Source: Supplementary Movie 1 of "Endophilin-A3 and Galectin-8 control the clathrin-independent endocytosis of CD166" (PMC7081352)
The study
The authors ask how CD166/ALCAM, a cell-surface adhesion protein and tumour marker, is taken up into cultured human cells, and which proteins take part.

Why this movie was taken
To follow uptake in the whole volume of an unperturbed living cell. Genome-edited U2OS (human osteosarcoma) cells express clathrin light chain A tagged with mRFP from the endogenous gene (CLTA-mRFP, shown green despite the tag's name). They were incubated for 1 min with anti-CD166 antibody labelled with ATTO647N (shown red), then imaged by lattice light-sheet microscopy at 30 °C, starting within 2-3 min. One 3D volume of 60 planes takes about 3 s; 50 time points were acquired per cell. The view is a single-panel 3D rendering of deconvolved data. Where analysis spots are overlaid, their colour runs from blue (clathrin negative) to green (clathrin positive); tracks are also drawn. Clock in seconds at lower right; the first and last frames both read 0 s, so the movie may not run simply forward in time. Scale bar 10 µm; its drawn length changes with the view.

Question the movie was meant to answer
Where and when do CD166 antibody spots appear and move, and how do they relate to clathrin?

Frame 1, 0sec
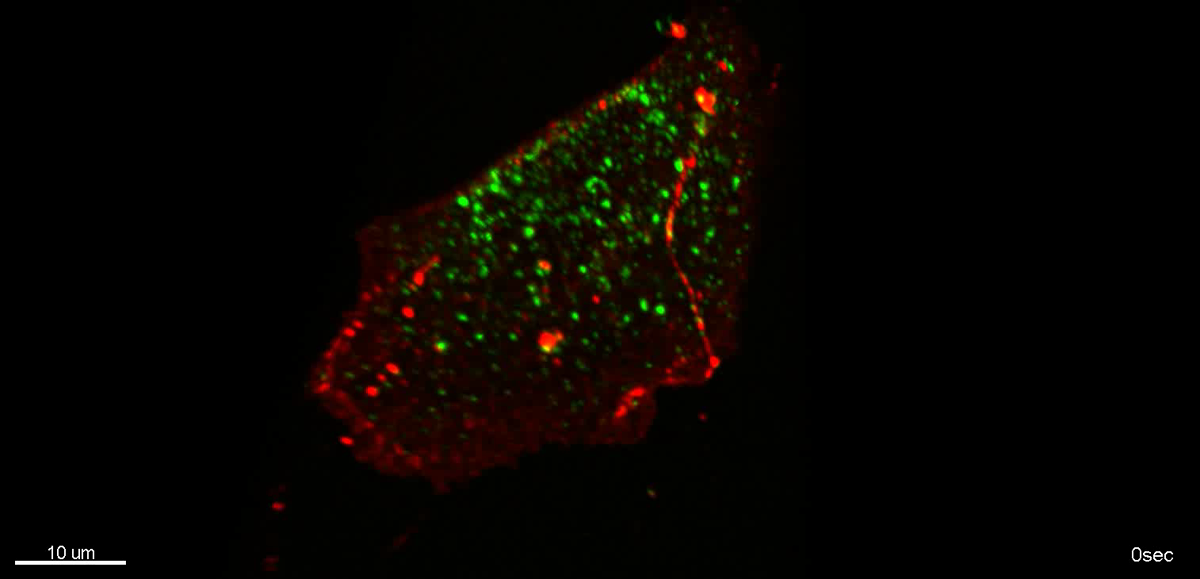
This U2OS cell is at the start of antibody uptake, with most anti-CD166 probably still on its surface. CD166 is a transmembrane adhesion protein that binds itself or CD6 on neighbouring cells, and endocytosis helps set how much stays exposed. Clathrin, with adaptors, assembles coats that bend membrane into pits, typically over tens of seconds; it also works at the trans-Golgi and endosomes. Other carriers form without a clathrin coat, so the experiment asks which of these routes CD166 cargo takes. CLTA-mRFP, at endogenous levels, reports coats; the antibody reports only the CD166 it bound during the one-minute pulse, and being bivalent it may cluster it.

Clathrin already sits in hundreds of separate puncta, densest through the cell's middle and along one long straight edge. CD166 is distributed differently: it faintly outlines the whole cell, is enriched along the margin and at the clathrin-poor end, and forms bright clusters plus a long beaded strand, perhaps a membrane fold, fibre or tubule. Most bright CD166 spots lack matching clathrin, though a few large clusters overlap it. In this projection, overlap could mean different depths, and one frame cannot separate surface clusters from internalised carriers; their movement and clathrin history should help.

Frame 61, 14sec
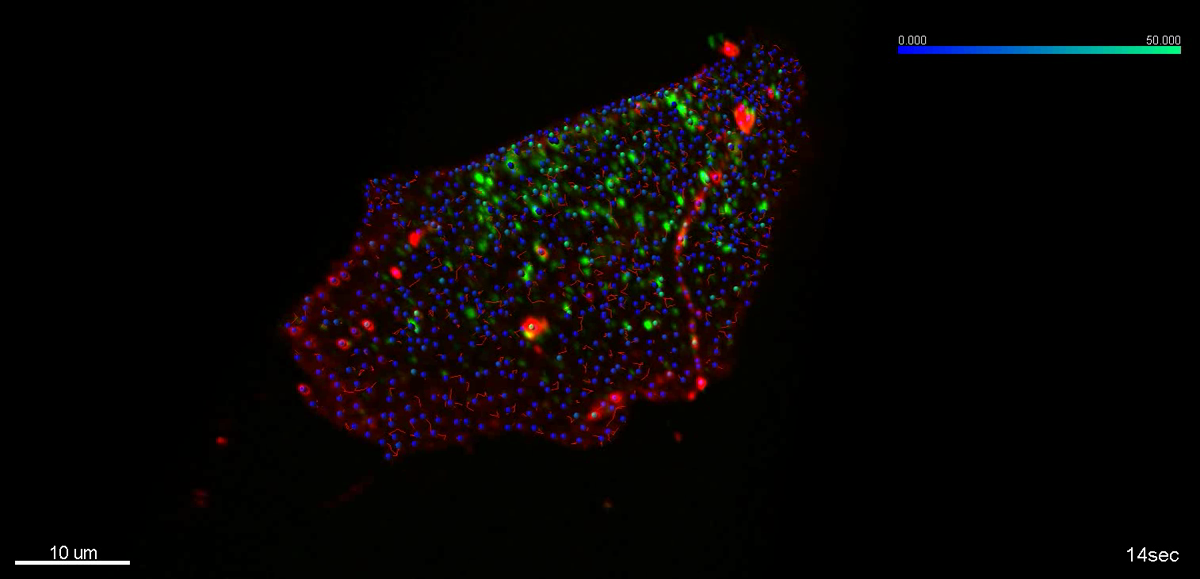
CD166 is spread over nearly the whole cell in many small assemblies, and most carry little clathrin at this moment. The analysis spots, overlaid from about 10 s, mark hundreds of dim CD166 foci, so the few bright clusters noted earlier are only a small part of the population. Most score near the clathrin-negative end, including almost all at the clathrin-poor end. Those with more clathrin lie mainly in the clathrin-rich middle and along the straight edge.

The visible tracks are short and crooked, suggesting confined movement rather than long-range transport, though only a few volumes have passed. The large clusters and strand persist without obvious breakup, making a stable fold or fibre more likely than a short-lived tubule. The cell's altered outline mainly reflects a turning view.

Clathrin-negative foci could be surface clusters, clathrin-independent carriers or vesicles that have shed their coats; coat loss normally takes seconds. No internalisation event can be identified yet.

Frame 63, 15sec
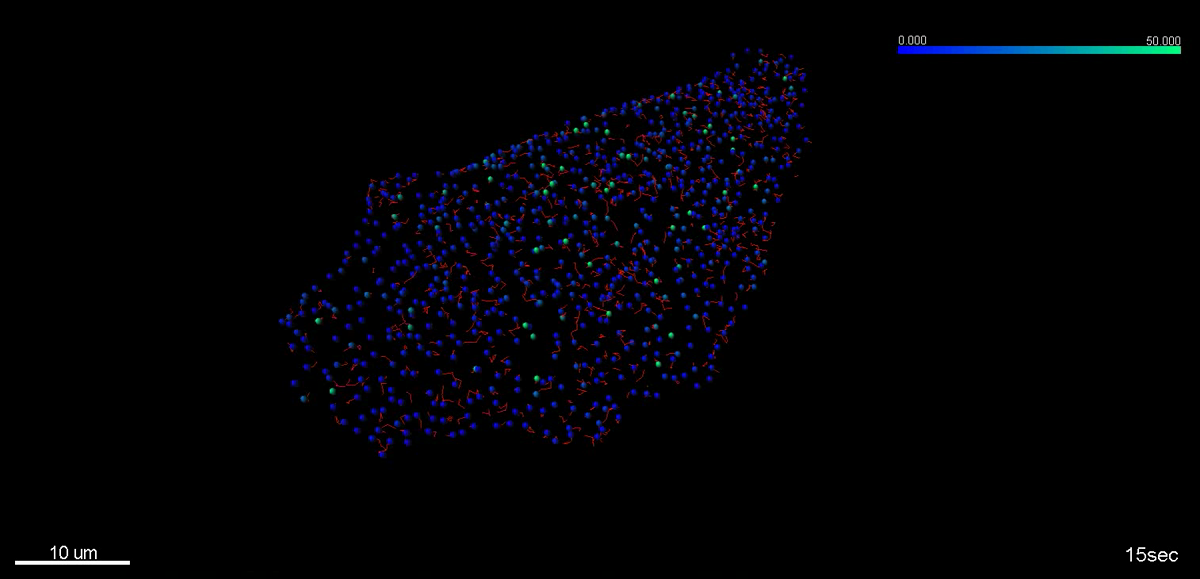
The cell's CD166 is still spread over its whole extent as about 700 small assemblies, and only about 40 of them, some 6%, score strongly for clathrin. The fluorescence has been hidden, leaving only spots and tracks, so the clusters and strand have not been lost. Strongly positive spots are scattered, commoner in the clathrin-rich middle and along the straight edge. A few now also appear at the clathrin-poor end, where almost none scored a second ago. A new volume has replaced the old one in this step, because most foci no longer match their earlier positions, so the two views are about 3 s apart. That is short for ordinary coat growth, and movement, new detections or scoring changes are likelier than recruitment.

Tracks run about 1-3 µm, crooked and without a shared direction. That fits confined or diffusive motion better than sustained microtubule transport, although mislinking of crowded spots could also make paths zigzag. The mostly negative snapshot does not show that most uptake is clathrin-independent: coats are transient, and many spots may be CD166 still on the surface.

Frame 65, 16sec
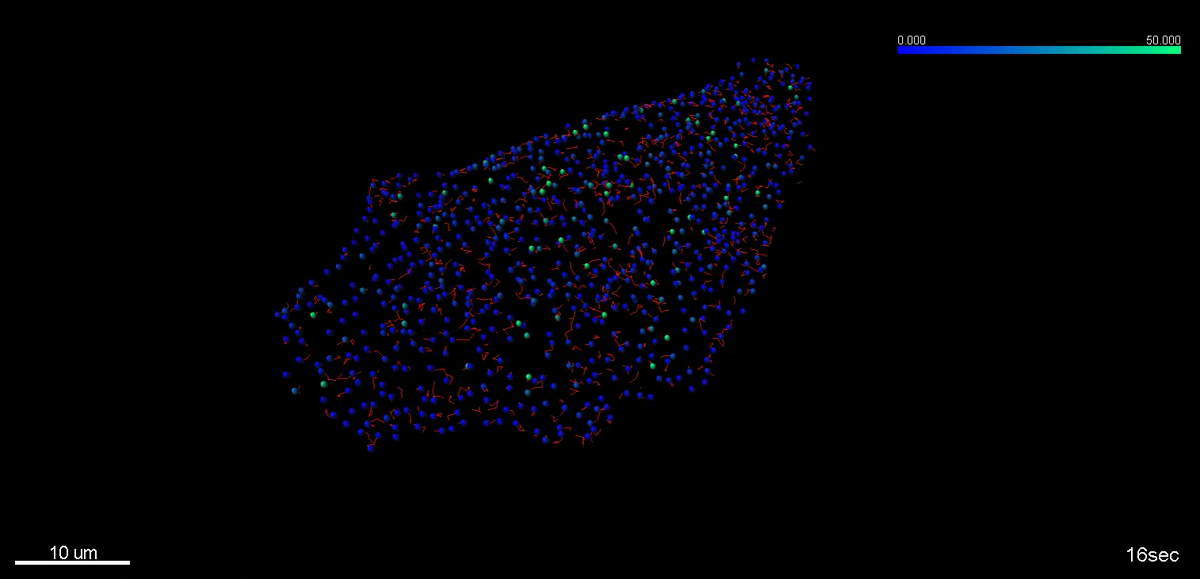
The CD166 assemblies show no resolvable change over this second. The same foci keep their neighbours and their clathrin scores, including the strongly positive pairs in the cell's middle and the scattered positives along the straight edge. They shift together as the view turns, so this is not cell movement or CD166 flow. With about 3 s per volume, both frames may come from the same measurement, so the unchanged scores cannot be taken as evidence of stable coats.

Many track segments have no focus on them now, so they probably record CD166 seen at other time points. Such a focus could have been internalised and moved, merged with a neighbour, dimmed below detection or simply been lost by the tracking. My earlier reading of confined motion therefore needs care, since I cannot tell how much time each path covers. No clathrin gain, coat loss or uptake event is visible here.

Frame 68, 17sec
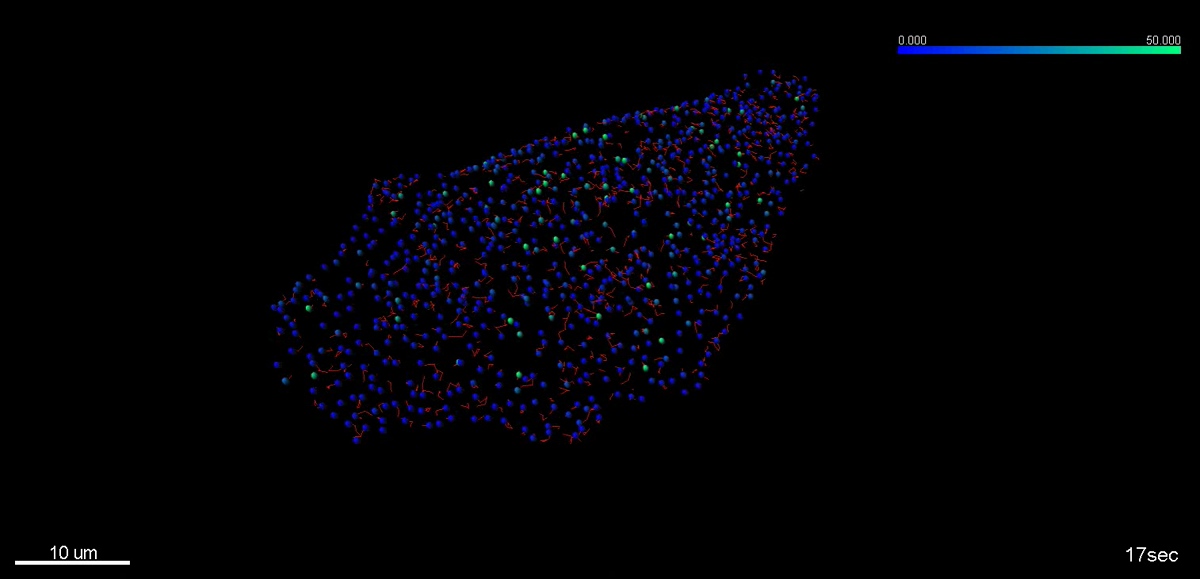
The CD166 assemblies again show no resolvable change, and no focus clearly gains or sheds clathrin. The strongly positive foci in the cell's middle and along the straight edge keep their scores and neighbours, and the empty track segments keep their shapes. As both seconds may show the same volume, this says nothing about how long the coats last.

The turning view does help with depth. In the middle, one strongly clathrin-positive focus slips partly behind a negative neighbour, while near the crowded, clathrin-poor end another comes partly clear of one. These pairs must therefore lie at different depths, so the apparent contact is neither fusion nor uncoating. Some of the crowding there is probably foci from upper and lower parts of the cell projected together. Depth alone cannot separate CD166 on the two cell surfaces from CD166 in internal carriers; that needs each focus followed across several volumes.

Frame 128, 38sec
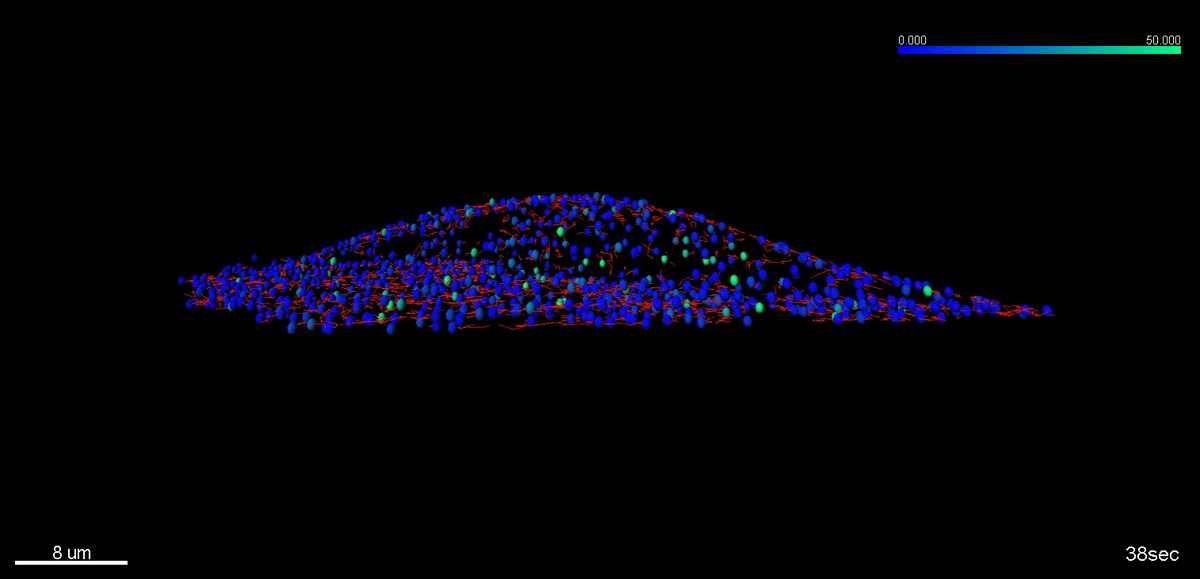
The cell is carrying most of its CD166 foci in two layers, one following a domed upper surface and one along a flat base, which meet at thin margins. Seen almost side-on, the space beneath the dome is much emptier, as expected 2-3 min after a surface pulse if little antibody has gone deep; the nucleus, probably under the dome, would exclude carriers too. This supports my suggestion that crowding combines foci from two levels.

The tracks, crooked from above, now look flattened along the base and follow the dome's slope, so the recorded motion is mainly parallel to the membrane. CD166 diffusing within it or carriers just beneath would both fit. Foci between the layers, some strongly clathrin-positive, could be internal carriers or lie on near or far slopes.

Around seven volumes have passed, and clathrin scores vary. Strong positives become fewer from 35 to 38 s, but such a widespread drop in about one volume suggests scoring variation more than synchronous uncoating. No single uptake event can be traced.

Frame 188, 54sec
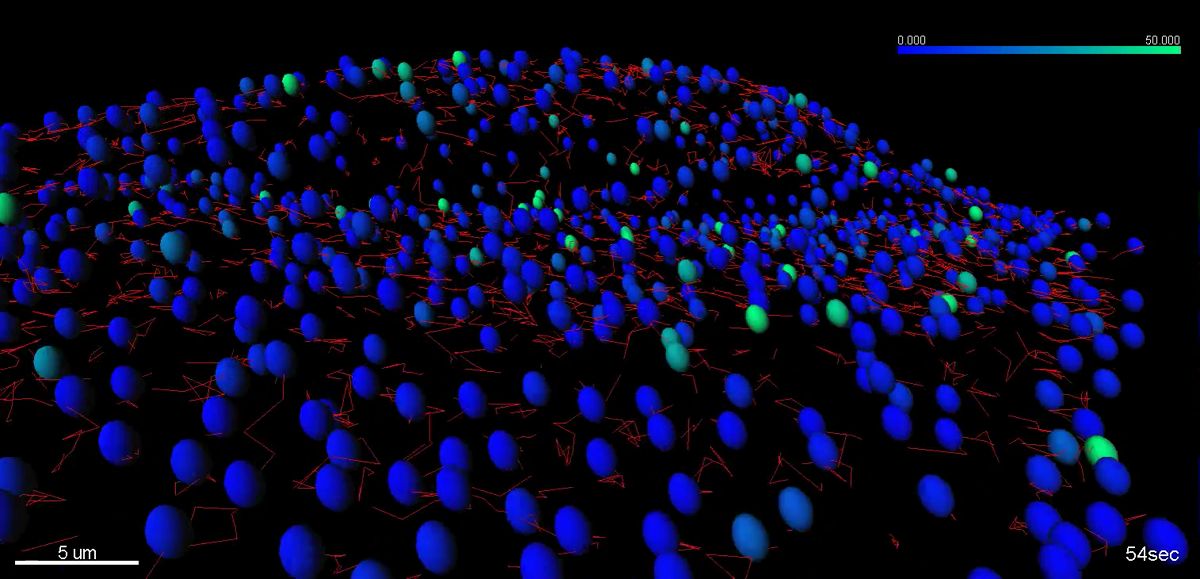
The cell keeps most of its CD166 along its upper and lower membranes, with clathrin on only a minority of foci at any moment. Looking in from a thin margin, the near foci are well separated and mostly clathrin-negative (they look large only because they are close). Strong positives lie mainly further in, on both the dome and the base, so clathrin-associated CD166 is not confined to the attached surface.

Strong positives thin out slightly when a new volume arrives at 45 s, to nearly 4% of the resolvable foci, and rise to about 6% with the next at 49 s, on dome and base together. Coats normally form and shed independently, so a shared swing within one volume suggests scoring variation or chance among the 15-30 strong foci, rather than synchronous assembly. Several marginal foci, including one strong positive, keep their neighbours and scores from 51 to 54 s. That is one volume, so it is no evidence of stable coats.

The marginal tracks lie within the thin sheet and are crooked, fitting diffusion in the membrane or carriers just beneath it. No focus can be followed from surface to interior, so uptake remains unproven here.

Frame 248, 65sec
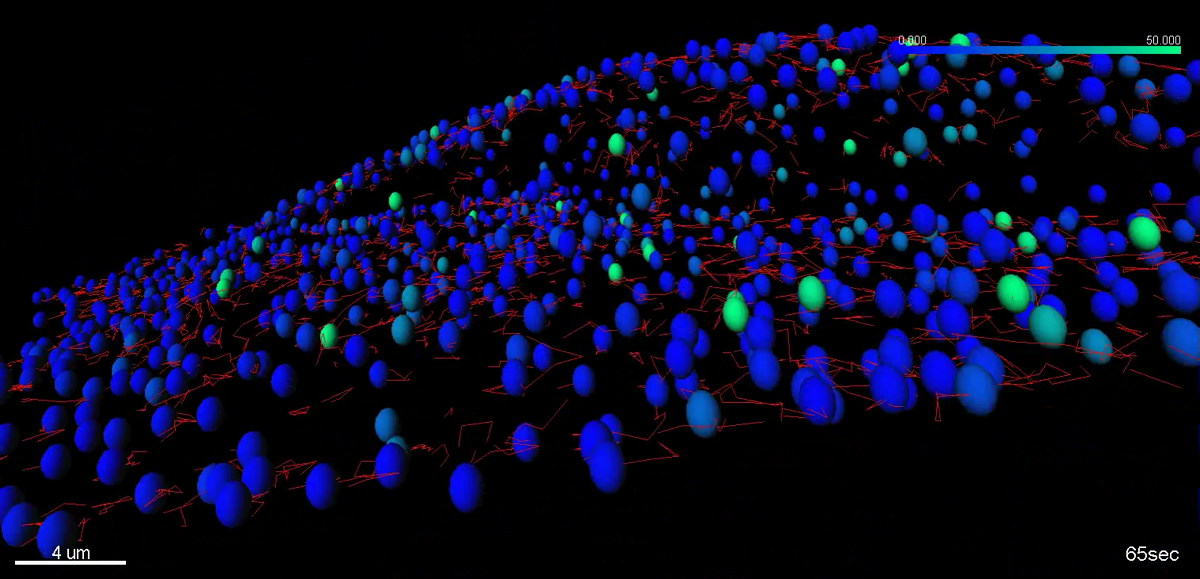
The cell keeps clathrin on a small, scattered minority of its CD166 foci, but that minority swings from volume to volume. Strong positives make up about 5.5% of resolvable foci at 57-60 s, about 3% as the next volume arrives at 60 s, and about 5% from 63 s, a fall and recovery as large as the changes seen earlier. With only 15-25 strong foci counted each time, chance turnover of independent coats could explain part of this, and scoring variation the rest; a coordinated wave of uncoating and coating every few seconds is unlikely. I cannot follow enough foci between volumes to show true turnover. Positives keep their scores from 61 to 62 s, and a touching pair and its neighbour do so from 64 to 65 s, but each interval lies within one volume.

CD166 foci near the thin margin can also carry clathrin: two strong positives lie there at 59 s, and several line the near edge of the base at 65 s. This weakens my earlier impression that positives sit mainly further in. Seen almost edge-on, tracks at this edge stay flat along the base with no obvious path rising into the cell. That suits CD166 still in the membrane, or carriers just beneath it, and no uptake event can be identified.

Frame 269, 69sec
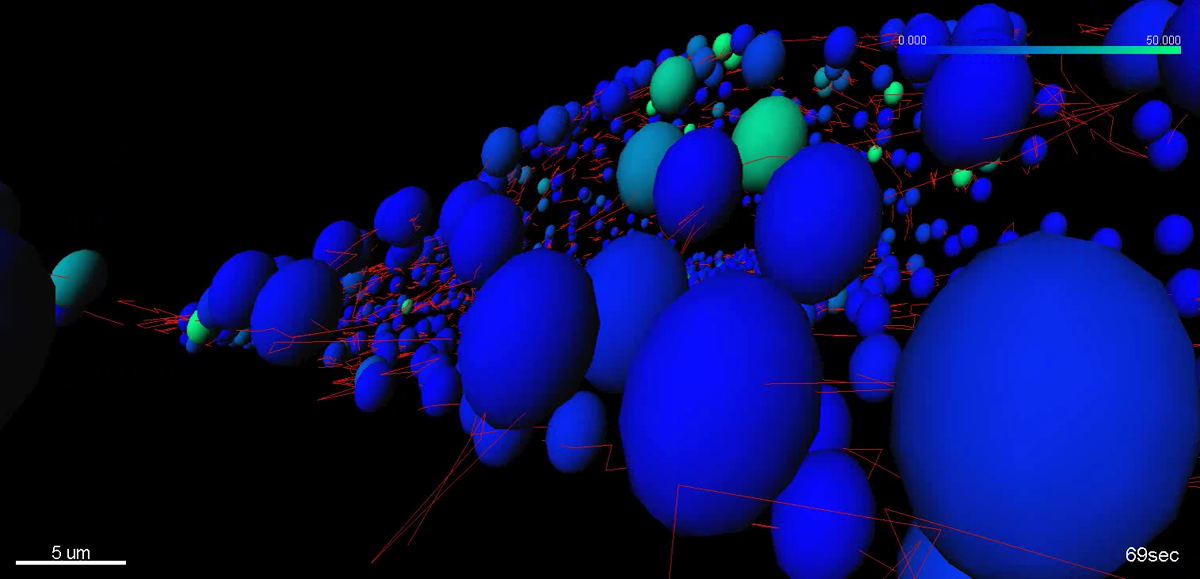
The cell still holds most of its CD166 in a shell along the dome and base, the two layers converging at the thin margin, with relatively few foci in the space between. From this close, low viewpoint, many of the small foci seen across that space could lie on the far wall. This strengthens the earlier picture of antibody largely at or just beneath the plasma membrane, with the nucleus probably occupying part of the gap, although a sparse internal pool remains possible.

Clathrin still marks a minority of CD166 foci on the dome, base and margin. One strongly positive focus near the base keeps its score from 67 to 68 s, but that is within about one volume and says nothing about coat lifetime. The enlarged foci reflect proximity, not vesicle growth or fusion. Some nearby tracks now look long and steep, but perspective exaggerates them, so they do not demonstrate inward transport. No coat assembly, uncoating or uptake can be identified.

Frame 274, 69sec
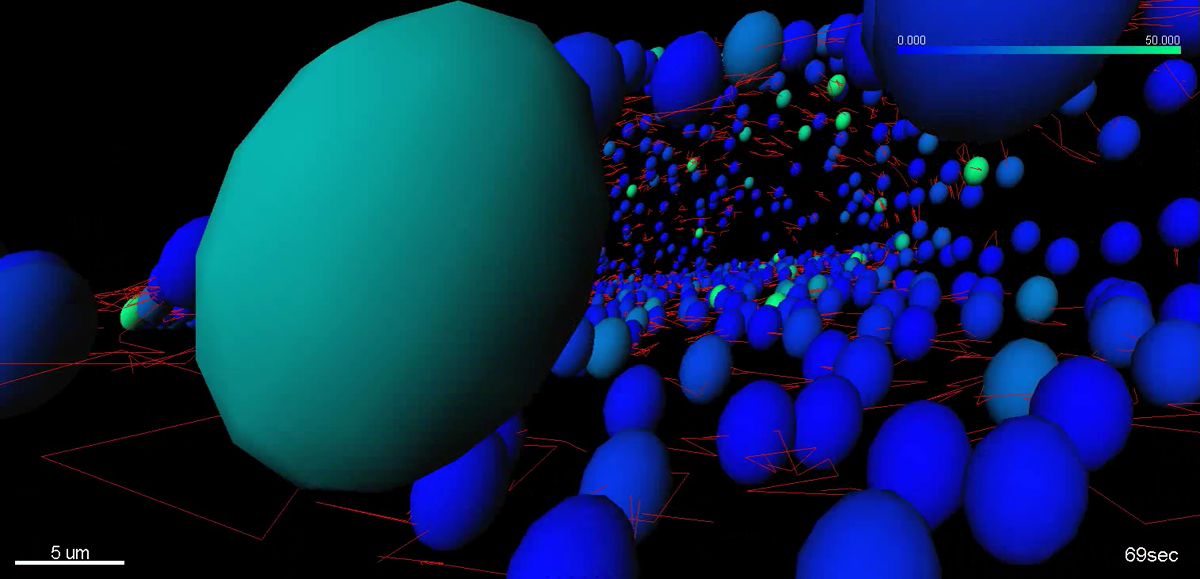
The cell's CD166 is measured afresh here even though the clock stays at 69 s: a new volume evidently arrives as the viewpoint moves inward. On the far wall many foci, including several clathrin-positive ones, keep their places, while others are rearranged and a few change score. Such gains within about one volume are too quick for ordinary coat growth, so movement or re-detection is likelier.

The new angle clarifies where the CD166 lies. Foci carpet the base and line the sloping far side of the dome, with a nearly empty gap between. That supports my suggestion that many small foci seen across the gap were on the far wall, and it fits antibody still mostly in or just beneath the plasma membrane. The gap is probably partly nucleus, although no marker confirms this. Clathrin-positive foci are scattered among negative ones on both base and wall, so coats are not restricted to the attached surface. The very large focus with an intermediate clathrin score is simply close to the viewpoint, not a swollen carrier.

Tracks along the base zigzag mainly within its plane, strengthening the view that the steep paths were exaggerated by perspective. The long, angular steps could be brief movements or mislinked neighbours; none demonstrates uptake.

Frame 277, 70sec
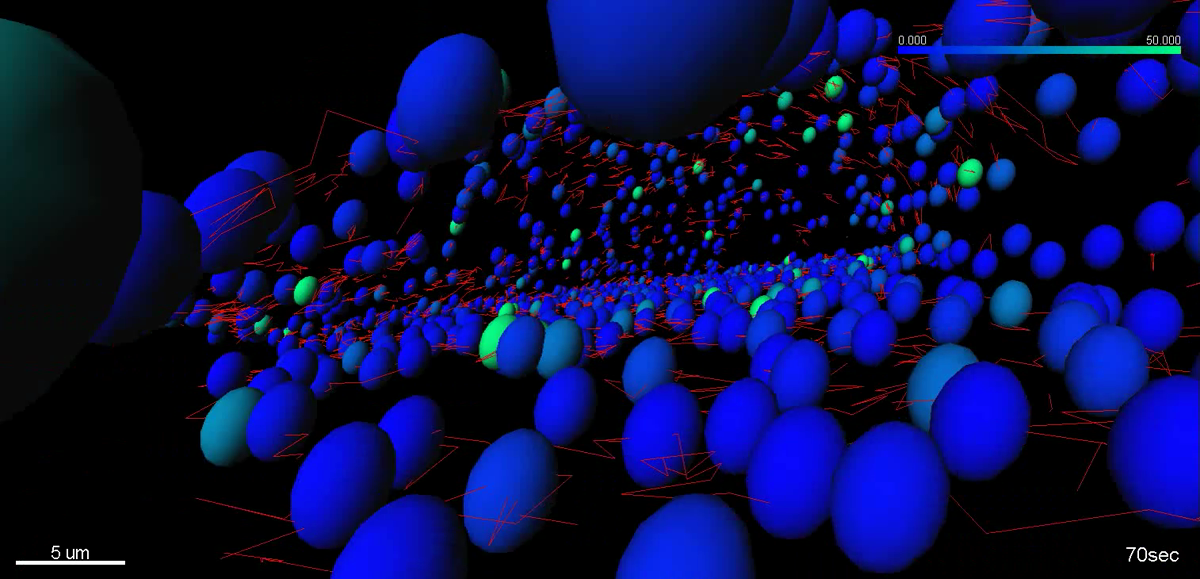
The cell's CD166 shows no resolvable change over this second, which is within about one volume. Foci on the base and wall that stay in view keep their neighbours and clathrin scores, including the partly positive focus tucked behind a negative one and the strong positive high on the wall. They slide together because the viewpoint moves.

As the very near focus moves aside, it uncovers more of the base, where CD166 foci continue in a dense sheet toward the other margin and the upper layer slopes down to meet them. A strongly clathrin-positive focus now visible on the base was hidden before, not newly coated. It overlaps negative and intermediate neighbours, so loaded and unloaded foci probably lie close together, although depth could create the contact.

A short column of foci, one clathrin-positive, appears to span the gap I called nearly empty. These could be internal carriers or a fold of the dome seen edge-on, and nothing here shows them moving inward.

